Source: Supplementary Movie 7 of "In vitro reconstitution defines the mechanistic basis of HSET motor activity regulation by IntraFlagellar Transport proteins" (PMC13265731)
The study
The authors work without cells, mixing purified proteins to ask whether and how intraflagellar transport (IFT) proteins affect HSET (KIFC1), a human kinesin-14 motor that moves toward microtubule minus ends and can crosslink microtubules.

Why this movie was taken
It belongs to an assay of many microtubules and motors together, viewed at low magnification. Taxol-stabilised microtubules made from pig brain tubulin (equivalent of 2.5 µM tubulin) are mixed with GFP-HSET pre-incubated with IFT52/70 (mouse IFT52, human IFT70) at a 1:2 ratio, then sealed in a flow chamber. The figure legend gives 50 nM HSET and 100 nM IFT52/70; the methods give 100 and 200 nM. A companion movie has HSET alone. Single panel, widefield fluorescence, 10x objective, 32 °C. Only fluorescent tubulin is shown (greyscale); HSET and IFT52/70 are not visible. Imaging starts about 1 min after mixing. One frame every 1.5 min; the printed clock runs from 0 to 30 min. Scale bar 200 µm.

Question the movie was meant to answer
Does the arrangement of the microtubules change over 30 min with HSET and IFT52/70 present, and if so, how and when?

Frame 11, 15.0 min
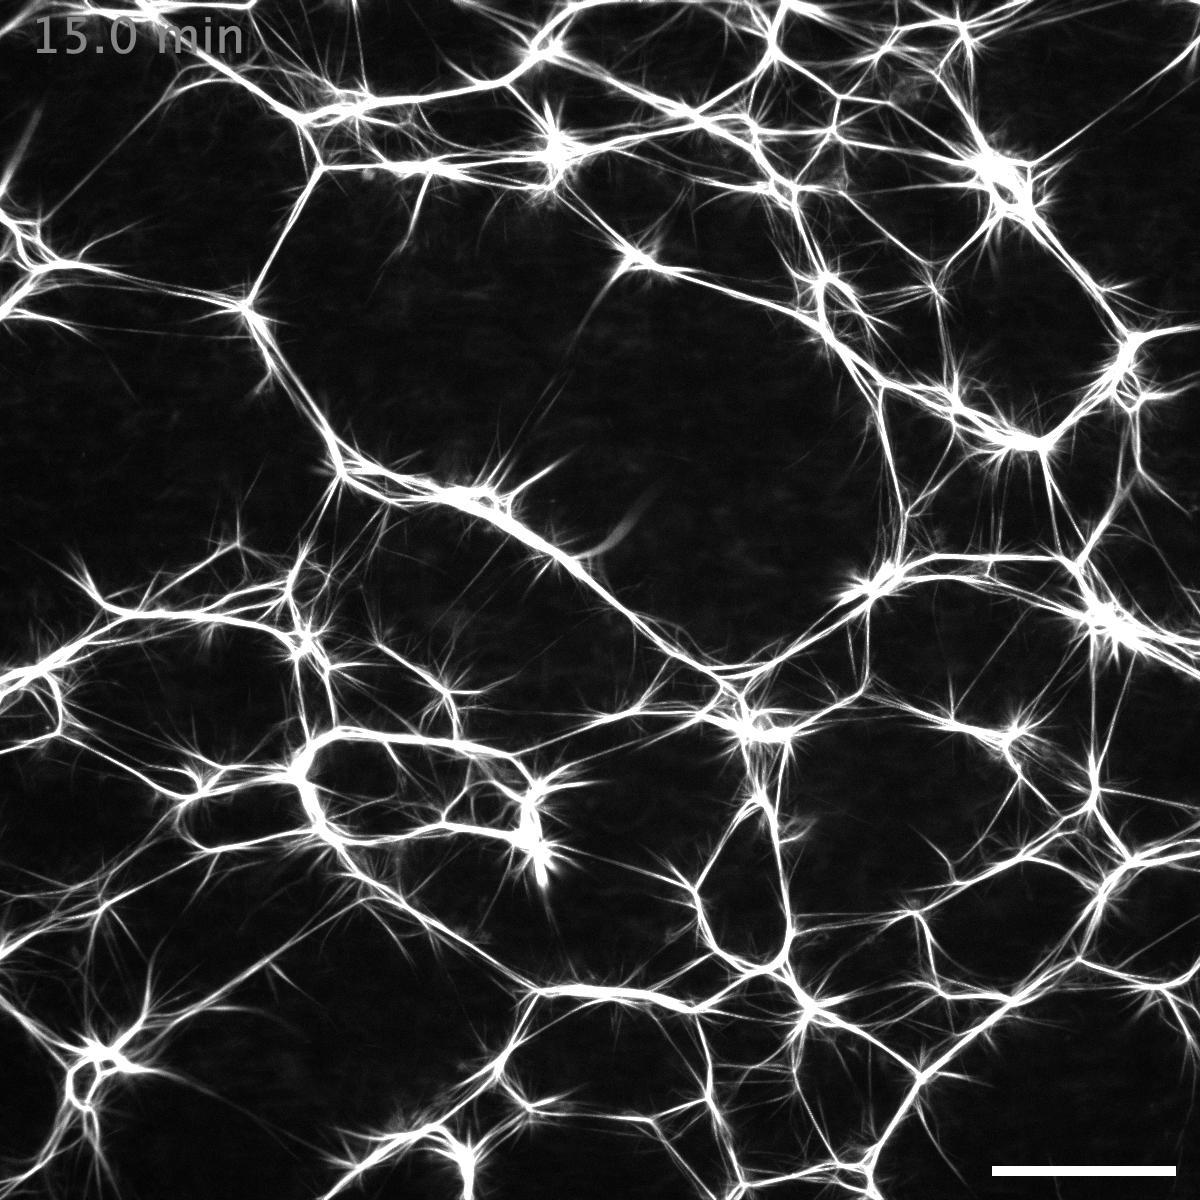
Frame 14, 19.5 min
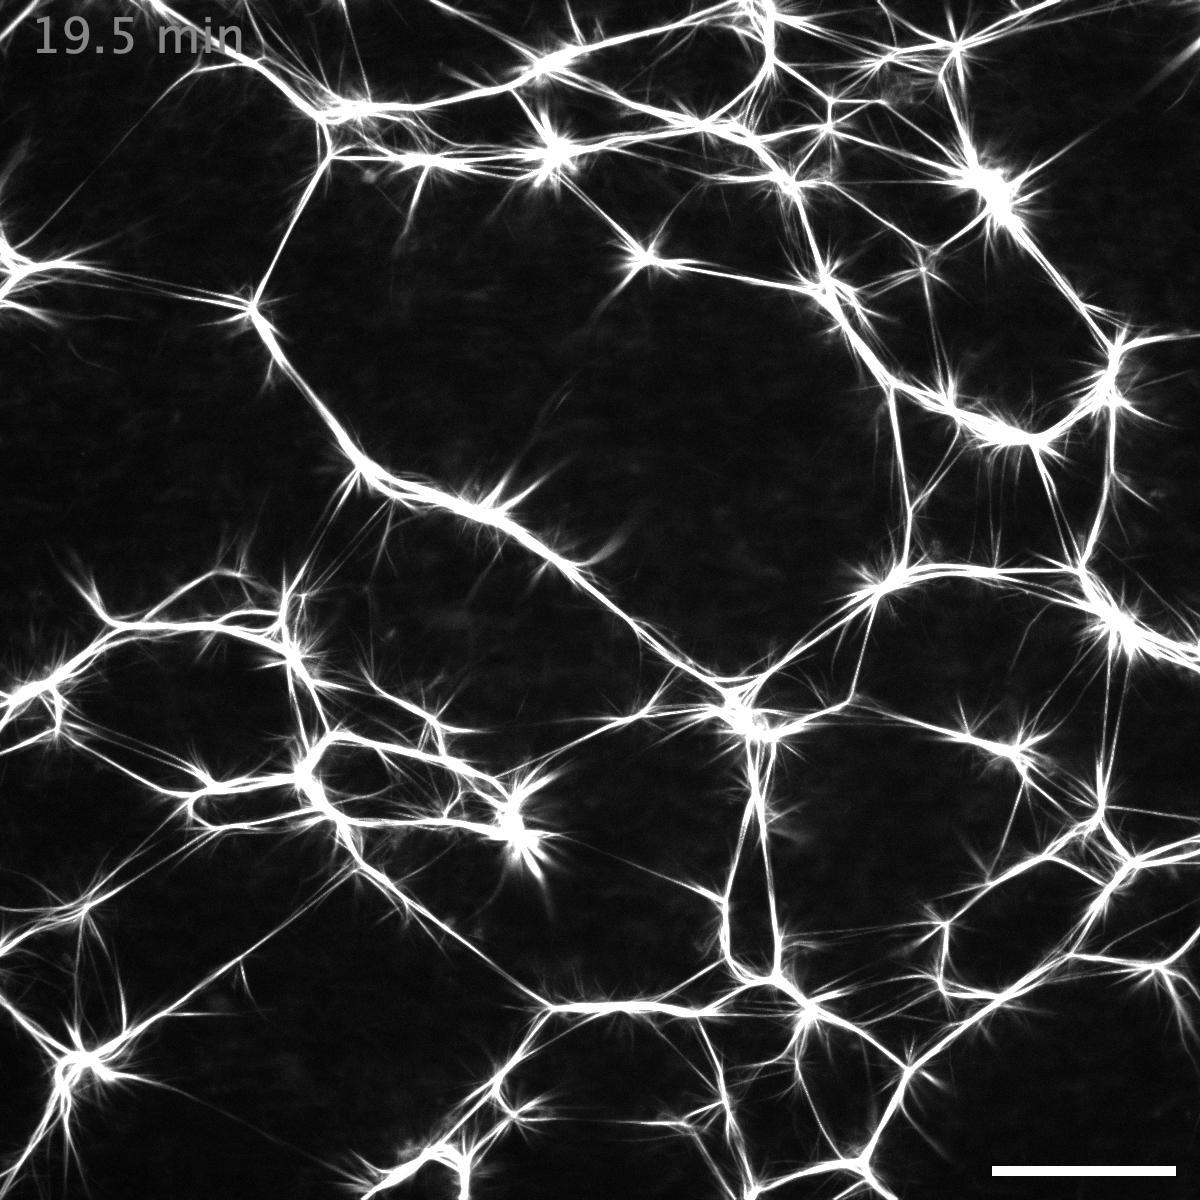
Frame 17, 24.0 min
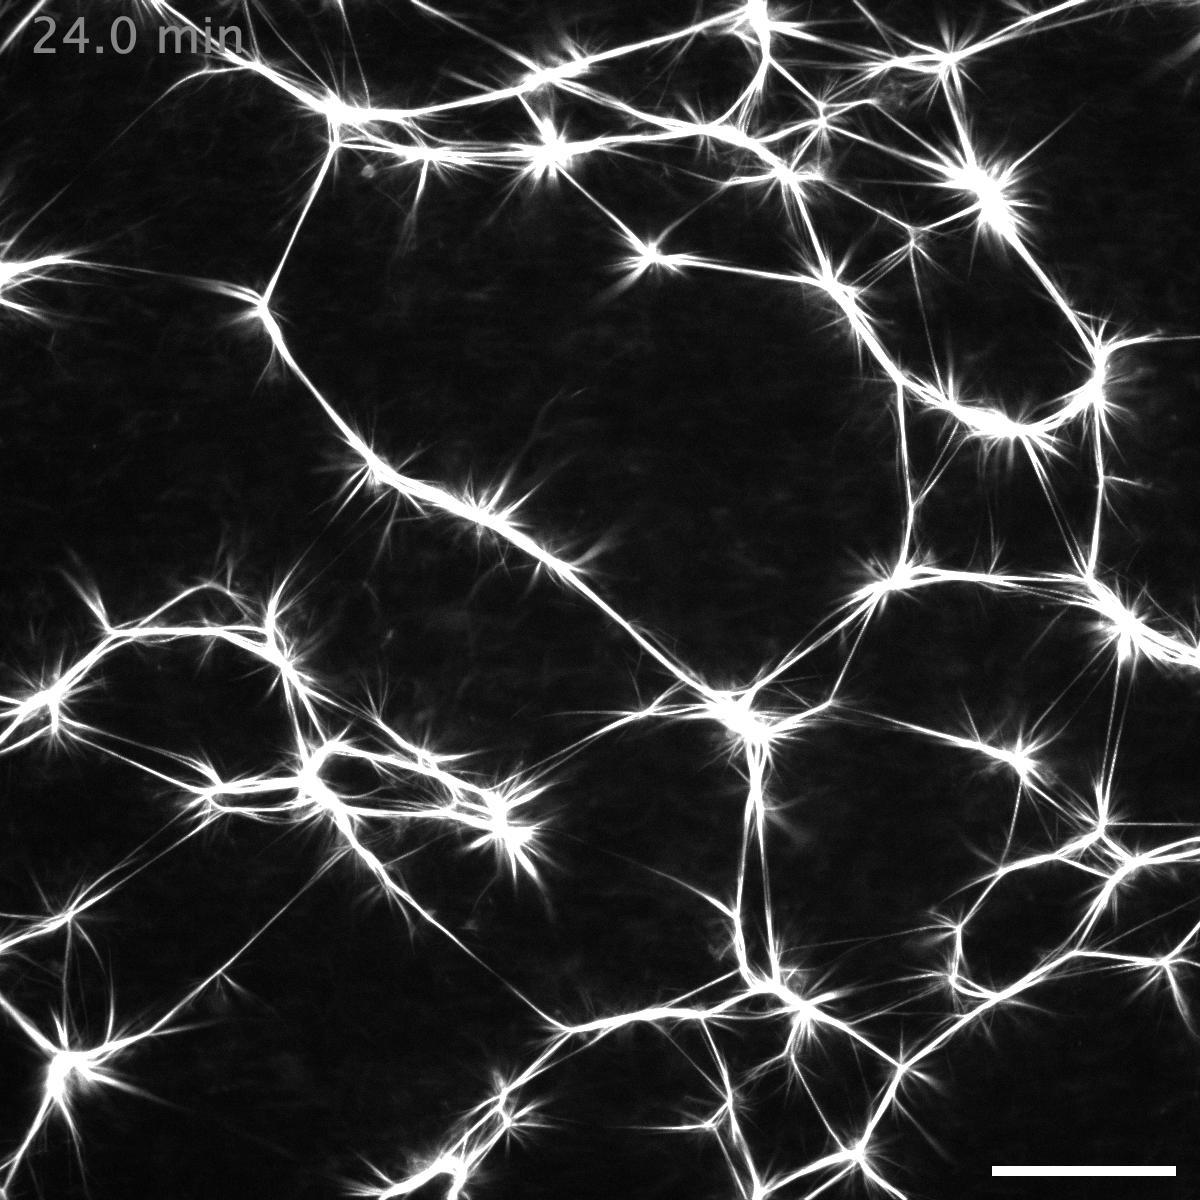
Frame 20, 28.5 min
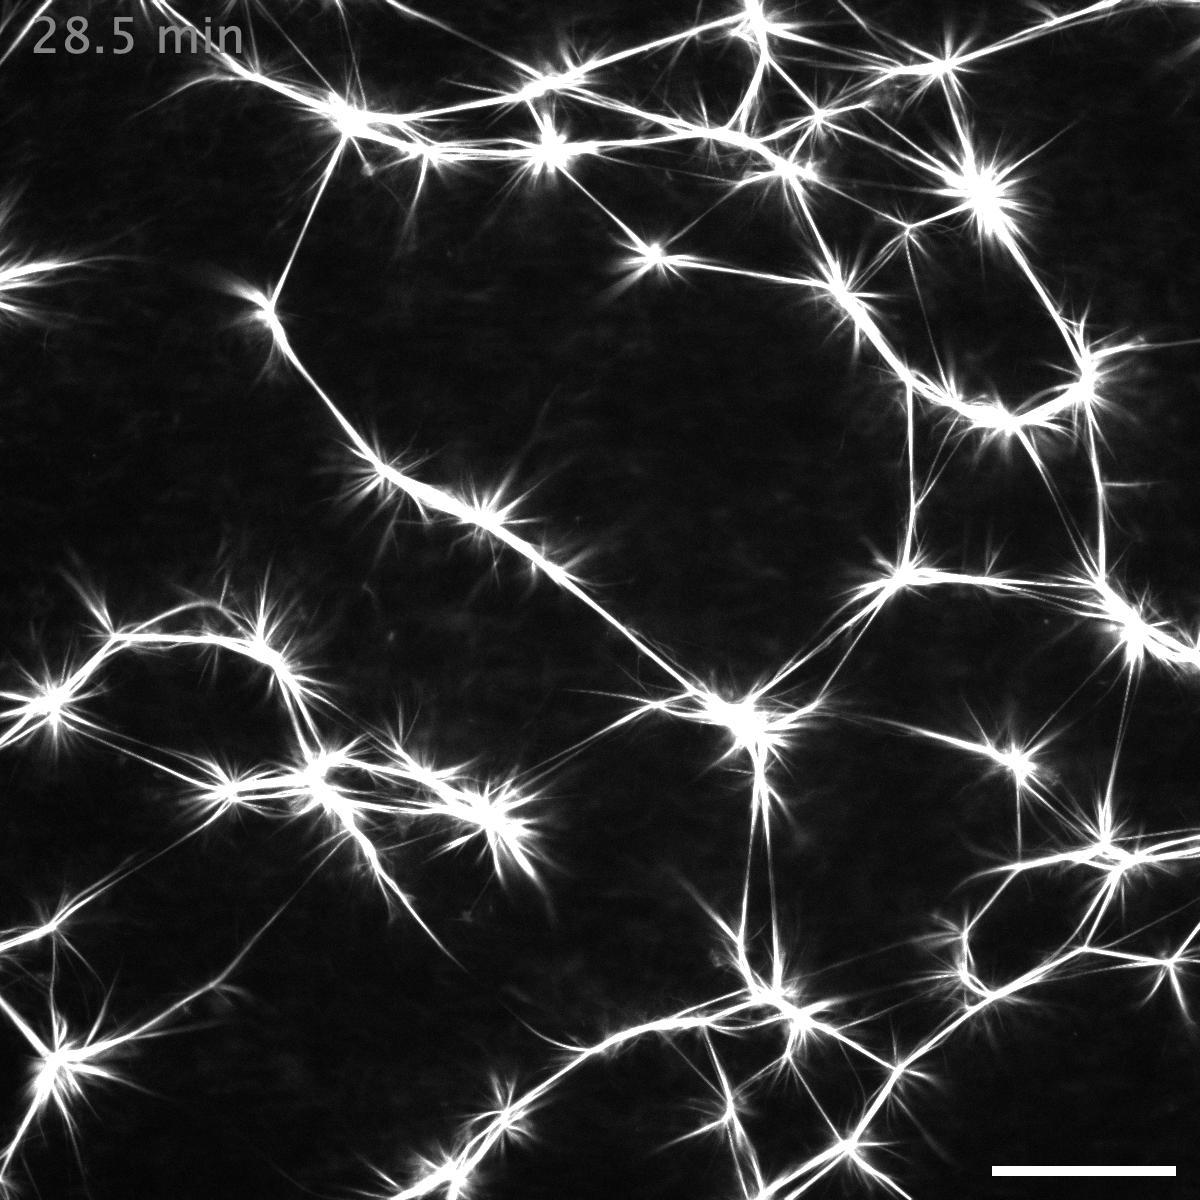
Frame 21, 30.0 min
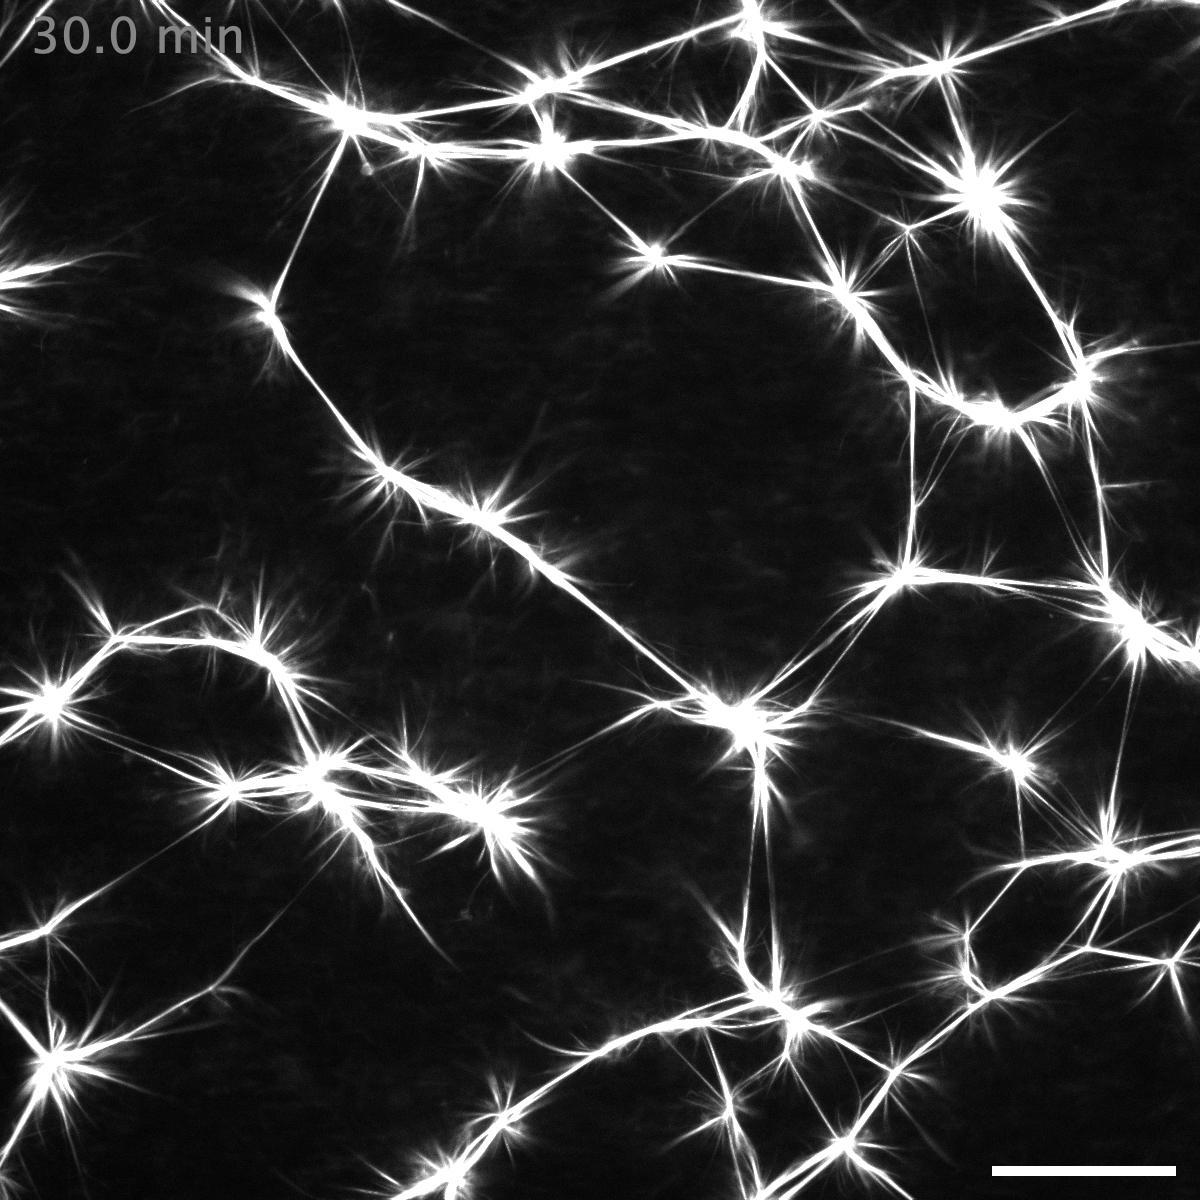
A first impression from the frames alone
Cables turn into a string of asters, suggesting a second, slower stage of sorting after zipping. Frames: around 15-18 min the large cable is mostly a continuous bundle with scattered side filaments. By 24-30 min bristles concentrate at discrete foci with smoother bundle between them, and the right-hand cable shows the same beaded form. Judged by eye against the scale bar, neighbouring foci are very roughly 80-130 µm apart. Established knowledge: minus-end-directed crosslinking motors can sort filaments into asters. Inference: fast zipping first makes mixed-polarity cables, then slower polarity sorting divides them into asters, perhaps with a characteristic spacing set by filament length and motor travel. The earlier notes recorded the change in bristle pattern, but not a two-stage process or a possible spacing.

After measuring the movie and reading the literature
Old branch points in cables become star-shaped clusters
In a test-tube mixture of microtubules and a minus-end motor, thick cables end up looking like strings of stars, but most stars sit where branch points or clumps already were and no regular spacing was shown; the paper already reports that networks turn into asters.

Kinesin-14 crosslinks microtubules and walks to their minus ends, so mixed bundles can contract and gather into asters. The first reader proposed that fast zipping makes smooth cables, which a second, slower step divides into regularly spaced asters. The decisive test, polarity-marked filaments, cannot be run on this movie.

The end state is real: 3 of 3 named cables carry bristled foci joined by smoother bundle by 30 min. The proposed history mostly is not. I carried 68 final foci backward by optical flow. At 19.5 min, 81% lay near an existing focus, against 31% of random points on the network, and 85% lay near a branch point, against 51%. At 12 min the figures were 53% v 31% and 74% v 48%. Frames 5-12 show the large cable forming by collapse of a branched mesh, with its left focus already a junction. Detected foci fall from 160 to 73, with losses above gains in 11 of 12 intervals. This is mainly coarsening of inherited foci. It is not complete: about 19% of foci have no precursor at 19.5 min, and the right cable's bristle profile at 12 min does not predict its final one (r 0.03).

Is there a later phase? In 1 of 3 cables. The large cable keeps its length after 19.5 min, while its bristle signal times length rises in 8 of 8 measurement settings, by 15-49%. In the right cable shortening accounts for the rise; the upper cable depends on the setting. Bristle unevenness falls in 21 of 24 tests, the opposite of progressive concentration. Whole-image contrast is flat from frame 13, and total signal and background are steady, so display drift is unlikely. Clipped cable cores limit the rest.

No characteristic spacing is shown. Gaps between main foci run from 78 to 163 µm, and nearest-neighbour variation (CV 0.51) lies inside a detector-matched random null (0.49-0.85).

HSET alone, in one field, also ends in bundle-linked asters: 85% of 96 foci sit near a frame-14 focus, though the branch-point link is weaker (62% v 50%). IFT52/70 is therefore not required.

The paper itself says contractile networks form first and evolve towards asters, and Fig. 5d shows linked asters with HSET and IFT52/70 at their centres. The nearest other work opened reports bundle-aster mixtures with HSET. What remains is a small refinement: where asters form in a cable is largely set earlier. Motor cause and minus-end-in sorting here are inference.

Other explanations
1. Separate slower stage that divides uniform cables into new asters by polarity sorting. The needed test, polarity marks, cannot be run. For: large cable gains bristles at constant length in 8 of 8 settings, while RMS contrast is flat (1.37 at frames 13 and 21); up to 19% of foci lack a frame-14 precursor. Against: growth beyond shortening is firm in 1 of 3 cables; CV falls in 21 of 24 tests; whole-field share of signal in the bristle zone is flat at 0.24 over frames 15-21. About 15%.
2. Characteristic spacing from filament length or motor travel. Against: inside the matched random null; gaps 78-163 µm; merging changes them. Changing filament length cannot be tested. About 5%.
3. Geometry only: shortening concentrates a fixed set of bristles. Fits the right cable, unclear for upper, fails for large. Contributes; about 10% as sole cause.
4. Focus, bleaching or display change. Background and total signal are stable. Under 5%.

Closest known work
Nearest: PMC13265731 itself (opened): same movie, contractile network then asters, motor at aster centres; does not follow individual foci or measure spacing. Left over: the inheritance count (81% v 31%) and one cable's late growth.
PMC6037785 Norris 2018 (opened): HSET on stabilised microtubules gives bundles unclustered, asters when clustered, and bundle/aster mixtures at intermediate soluble tubulin; no IFT; foci ancestry not in passages read.
PMC6198040 Roostalu 2018 (passages opened): HSET and KIF11 make polar or nematic networks; bundled KIF11 networks begin to polarity-sort and contract; dynamic microtubules.
PMC9835929 kinesin-4 (passages opened): asters merge into wormlike structures; contraction followed by surface roughening; plus-end motor.
PMC10014072 (passages opened): aster size depends on motor, including Ncd; light-induced.
PMC6615854 (passages opened): simulated mixed-polarity actin bundles become asters or bundle-aster hybrids.
PMC4764591 (search result only, not opened): contraction by dynein clustering of minus ends.

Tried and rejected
First tracing jumped onto bristles in frames 19-21 and changed strand in the upper cable; replaced. Control traces 'left' and 'arc' also jump, so control cables are not used for per-cable claims; 'bottom' did become more uneven (flank CV 0.45 to 0.82), which is the first reader's pattern in HSET alone. Arm counts round foci were at least 3 almost everywhere and do not discriminate. Unmatched spacing null replaced by a matched one. A first optical-flow run gave no output and was repeated at lower resolution.

